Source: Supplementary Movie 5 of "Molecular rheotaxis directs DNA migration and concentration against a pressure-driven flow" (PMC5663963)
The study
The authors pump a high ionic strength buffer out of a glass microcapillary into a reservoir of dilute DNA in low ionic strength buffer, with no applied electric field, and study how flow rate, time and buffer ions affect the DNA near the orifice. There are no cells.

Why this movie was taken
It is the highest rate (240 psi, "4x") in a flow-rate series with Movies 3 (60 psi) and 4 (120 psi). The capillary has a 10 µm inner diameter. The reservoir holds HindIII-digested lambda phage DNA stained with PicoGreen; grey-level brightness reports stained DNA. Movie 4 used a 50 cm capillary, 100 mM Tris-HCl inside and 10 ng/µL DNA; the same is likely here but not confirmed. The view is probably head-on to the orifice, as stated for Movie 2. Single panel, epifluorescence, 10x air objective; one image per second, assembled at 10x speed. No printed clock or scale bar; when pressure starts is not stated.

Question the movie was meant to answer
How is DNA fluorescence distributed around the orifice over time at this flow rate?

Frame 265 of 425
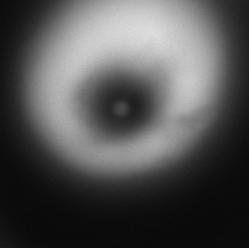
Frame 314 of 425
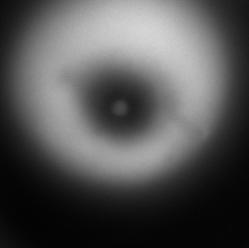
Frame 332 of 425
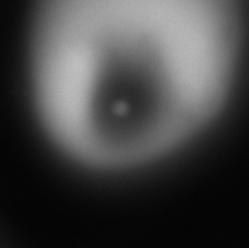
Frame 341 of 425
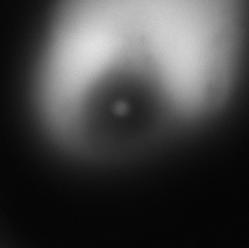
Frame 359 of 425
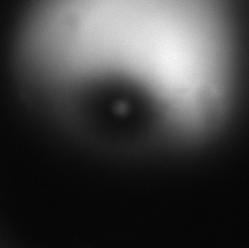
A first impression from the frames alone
A ring that seems full becomes unstable as a whole, long after it formed. Frames show a closed ring from about 124 that keeps filling. Its brightest side stops rising by about 265. At 326–341 the ring leans and opens within seconds, although no change in the applied conditions is marked. Inference: stored DNA may act back on the trap by changing local density, viscosity, conductivity or wall flow, so that stability is lost above some load. Known physics: a salt- and DNA-laden fluid beside dilute buffer can convect. Pump drift, bench disturbance or a drifting clump could do the same, and this is one run.

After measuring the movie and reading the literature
A DNA ring opens sideways, then partly refills
In one recording, a ring of DNA around a fast-flowing outlet was swept into a one-sided cap within about half a minute and then partly refilled; the cause is untested, but the trap was not simply full, because it became brighter afterwards.

No file here can test why the ring opened: there are no tracers, no pressure log, no DNA series and no second run at this flow. One opening was seen in one movie at 240 psi, and none in the two lower-flow movies.

High-salt buffer leaving a capillary draws DNA toward the outlet, and at high flow the DNA settles in a ring. The failure of this ring is real. Asymmetry reached its lowest value at frame 320 (0.075), then 0.53 by frame 356. Its 30-frame change, 0.459, stands against at most 0.092 elsewhere in the movie and 0.139 and 0.119 in Movies 3 and 4. The lumen stayed in place and there is no splice.

'Full' and 'as a whole' do not hold. The lower side was still filling when the top levelled off, and the remaining cap later became brighter than the ring had been, 205 against 170 in the top quadrant. Ring signal recovered from 17.6e5 to 26.6e5 by frame 388, and a slower second lean followed. Brightness is itself an imperfect measure of DNA, because the paper notes salt-dependent dye binding.

A load threshold is poorly supported. A cap on the same side existed at frame 70 with about a fifth of the later signal, though that was a filling stage. Movie 4 was brighter and did not open, though its flow was lower and display scaling is unknown.

I favour, at about even odds, a sideways push by surrounding liquid. At onset all four sectors move upward together, with a known-shift control recovered. Against this, the top dims first, and by frame 333 the top reverses while the left and bottom keep rising, so the motion is not a rigid push. An earlier clue, fading haze before the opening, failed its control: the haze falls as much in Movies 3 and 4. A dark clump was already in the closed ring some 80 frames earlier and loss did not begin beside it. A pressure change should alter the hole all round, which was not seen.

The paper already reports donuts and, infrequently, an unstable bolus that is dislodged; in Movie 6 it streams away completely. The partial opening and refill are not described in the passages or figures I opened, and the axisymmetric model neglects natural convection. This is an undescribed variant of a reported instability, seen once. Repeat runs with neutral tracers, logged pressure and several DNA concentrations would decide.

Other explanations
1. DNA load acts back on the trap (first reader), about 15%. For: the only opening comes at the plateau, growth over 322-334 can be fitted by an exponential of about 5.8 s, and the paper's simulation has DNA distorting the field and altering viscosity. Against: a quadratic fits better (rmse 0.0019 against 0.0045); the cap later exceeds the plateau brightness; the second lean starts at 92% of peak ring signal; Movie 4 is brighter and does not open, though at lower flow and with unknown display scaling. The needed dose series cannot be run.
2. Clump breaks the ring, about 12%. For: a dark streak sits in the ring at lower right and moves or breaks up during the event. Against: it is present from about 240 in the closed ring; loss starts at the top; Movie 4 carries a dark patch at 361-611 without opening.
3. Pressure drift, about 8%. Against: right and bottom inner radii changed by only a few px over 316-332 while top and left changed in opposite ways. A small drift is not excluded and there is no log.
4. Stage, focus, lamp, splice or display artefact, about 3%. Against: lumen fixed, no splice, opposite changes in opposite sectors.
Undetermined or mixed, about 12%.

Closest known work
PMC5663963 (source, opened in parts): the nearest known result. Same trap; reports the donut and infrequent dislodging at high flow. In Movie 6 a compact bolus streams off downward over about frames 561-621 and leaves a bare lumen. What is left as new is only that, in one run, a donut opened on one side and partly refilled.
PMC9686125 (opened, keyword passages): steady, reversible diffusiophoretic trapping in grooves; no outlet ring and no instability in the passages read.
PMC10416570 (not opened; abstract opening only): steady colloid stripes in salt gradients.

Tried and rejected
Haze fall as a precursor: rejected, equal falls in Movies 3 and 4 without opening. Rigid sideways push: rejected for the later phase, since sectors move in different directions by 333. Exponential growth as a sign of instability: not diagnostic. Splice or repeats: none. Stage shift: at most about 0.7 px. Saturation: negligible in checked frames. All-round hole change as a sign of pressure: not found. Clump as trigger: poor timing. Whole-frame centroids of Movies 3, 4 and 6 not used, because reservoir light enters them. Searches for a matching trap instability: none found.

